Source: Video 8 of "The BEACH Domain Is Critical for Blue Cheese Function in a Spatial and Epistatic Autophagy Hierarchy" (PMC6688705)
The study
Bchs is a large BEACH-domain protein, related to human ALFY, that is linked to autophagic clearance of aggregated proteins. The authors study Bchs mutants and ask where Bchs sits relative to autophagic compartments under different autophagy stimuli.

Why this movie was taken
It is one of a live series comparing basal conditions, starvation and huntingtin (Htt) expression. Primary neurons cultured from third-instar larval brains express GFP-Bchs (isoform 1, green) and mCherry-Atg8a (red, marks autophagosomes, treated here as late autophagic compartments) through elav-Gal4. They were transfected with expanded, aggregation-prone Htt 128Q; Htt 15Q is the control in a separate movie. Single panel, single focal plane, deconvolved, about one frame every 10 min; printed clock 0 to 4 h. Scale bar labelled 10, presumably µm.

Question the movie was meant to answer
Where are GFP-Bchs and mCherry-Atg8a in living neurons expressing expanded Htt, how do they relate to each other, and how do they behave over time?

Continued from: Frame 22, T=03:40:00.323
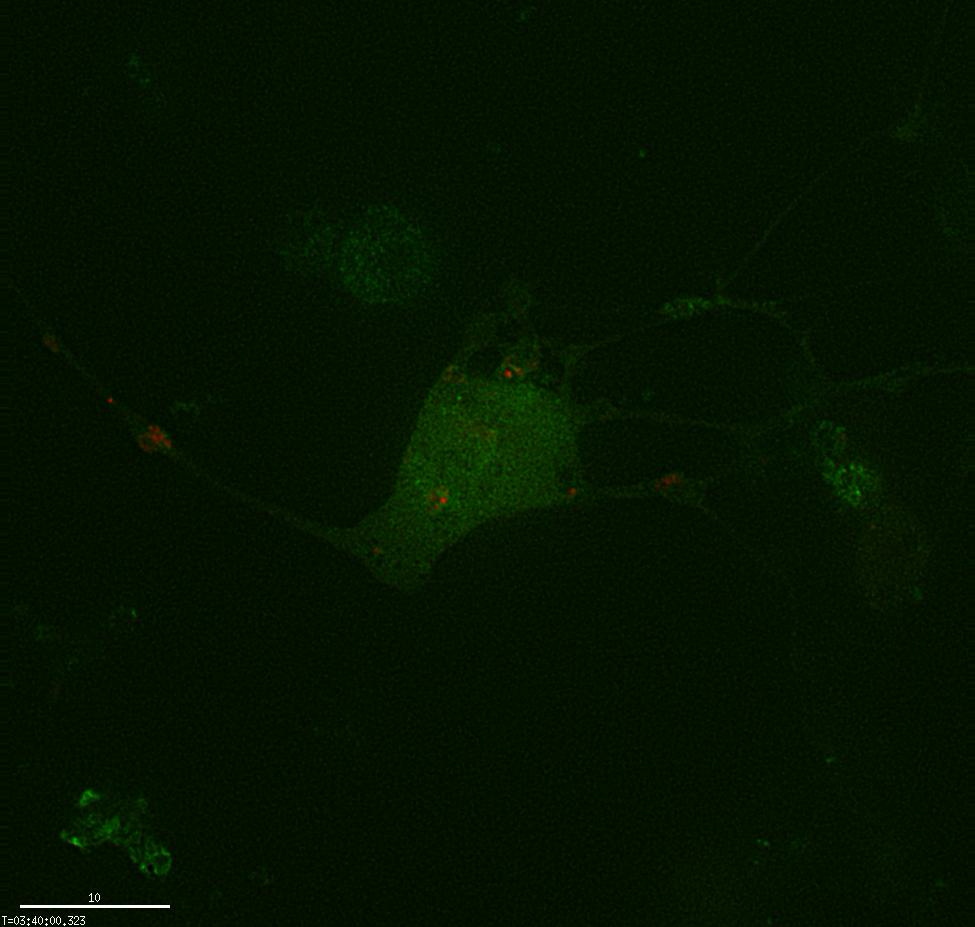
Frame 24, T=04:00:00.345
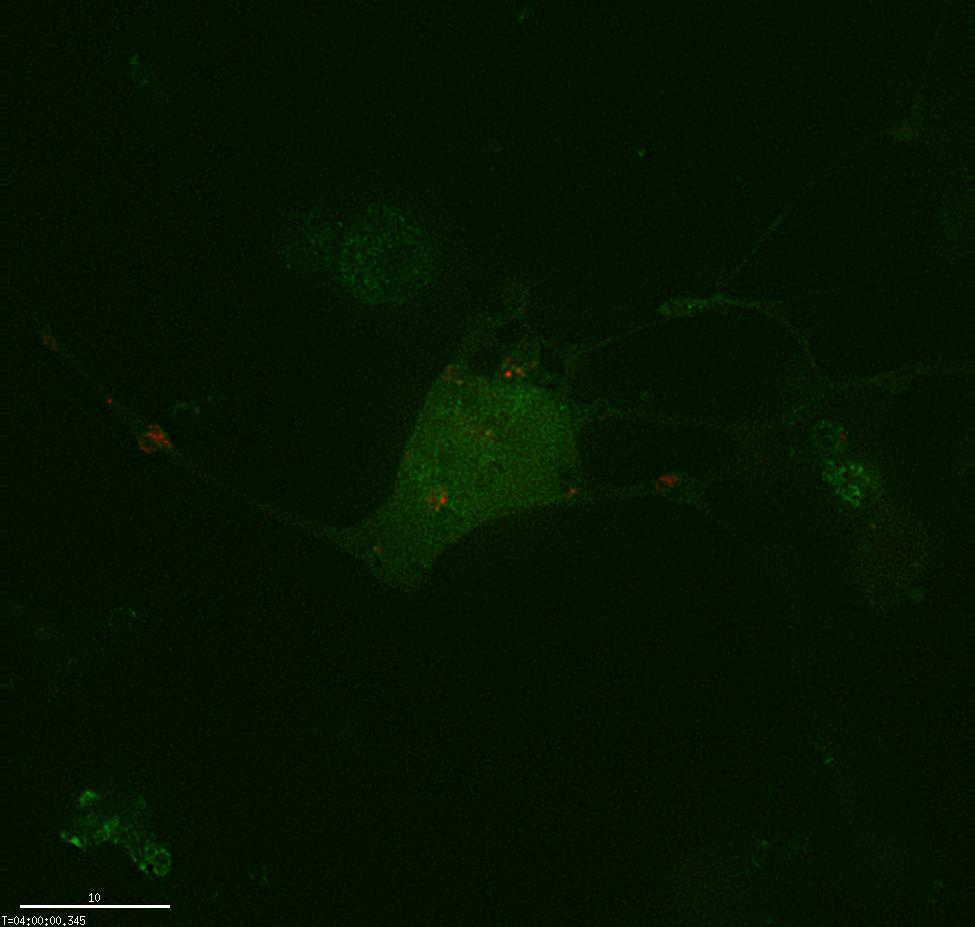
The neuron ends the four hours with its autophagic compartments still at their stations, so within this plane it reshapes them far more than it moves them. The long neurite's Atg8a satellite remains about 4 µm from the centre of its parent, which resolves as a ring with a dark lumen. The opposite neurite's patch is brighter again at 4:00, further weakening stepwise degradation as an explanation. The somatic ring and the curved apical outline now look more like separate spots, through membrane fragmentation or a changed section.

Small mixed Bchs–Atg8a signals appear at the soma's centre and strengthen at the basal-lobe spot, which has fluctuated throughout. The small apical spot stays double-positive to the end. Most Bchs stays diffuse, and isolated puncta come and go without Atg8a. This fits a lasting association at a few compartments and intermittent proximity at others, rather than bulk recruitment. Whether Bchs engages Htt 128Q, or cargo is being degraded, remains unresolved without an Htt label or a flux measurement.

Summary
This neuron combines a mostly cytoplasmic pool of Bchs with a small set of discrete Atg8a compartments in the soma and neurites. In the four-hour record, the largest neurite compartments keep their stations, and none is seen reaching the soma, though brief excursions between frames at least ten minutes apart would be missed. Their membranes instead rearrange locally. In the long neurite, adjoining Atg8a rings send out an extension that reaches about 4 µm at 0:40 and shortens to a rod at 0:50. By 1:00 a separate satellite marks where the rod's tip was, about 3.5 µm from the parent's centre. It draws in to 2.6 µm by 1:40, then moves out and is held near 4 µm from 2:50. The opposite neurite's compartment alternates between compact and elongated, dimmer forms. Somatic clusters persist near the base and between the apical vacuoles, shifting between rings and spots. A Bchs-rich, Atg8a-negative patch on a thin strand moves toward the soma, reverses, and joins a branch-point swelling by 2:40. Large size suggests mature compartments, probably including autolysosomes. Focus changes and dimming, probably bleaching, limit claims about assembly, dispersal or clearance.

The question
The movie answers partly. Location is clear: Bchs is mainly diffuse in soma and neurites with scattered puncta, while Atg8a marks rings and spots, as 0:00 and 0:30 show. Their relation is mostly separation, with a few lasting associations. A small apical spot carries both signals from 0:30 to 4:00, beside a brighter Atg8a spot with little Bchs. A distal compartment in the long neurite is also mixed, most strongly in the first hours. Contacts at the neurite base and basal lobe fluctuate. Over time, the large Atg8a compartments stay in place (0:00, 2:10, 4:00). A single plane cannot establish shared membrane. Unlabelled Htt, no flux measurement and a single neuron leave any Htt-specific effect unresolved. In a sister movie whose condition is uncaptioned, large Atg8a clusters also hold position over four hours, so parking is not evidently specific to 128Q.

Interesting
First, outgrowth, shortening and a lasting satellite at the rod's former tip fit tubule scission, as dynamin severs autolysosome tubules in worm neurons (PMC10002637). I am confident of the sequence, less so of the mechanism, because scission fell between frames and a separate autophagosome could have arrived. Imaging every few seconds in z-stacks, with a lysosomal marker and a block of scission, would test it.

Second, the large neurite compartments remain parked, often at swellings. They may be tethered, too big to move, or blocked by aggregates. Stationarity is well supported at this sampling; its cause is not, and the Bchs patch shows that slow movement along another process still occurs. Labelled Htt, tracked mitochondria and matched 15Q controls would separate a specific hold from a general transport failure.

Third, neighbouring apical Atg8a spots differ in Bchs for hours beside Bchs-free vacuoles. The double-positive spot could be at another stage, hold different cargo, or be a Bchs-bearing membrane pressed against an Atg8a compartment. The vacuoles could be swollen endolysosomes, or gaps between processes. Membrane dye, Lamp1 and pH probes, or correlative electron microscopy, would distinguish these.

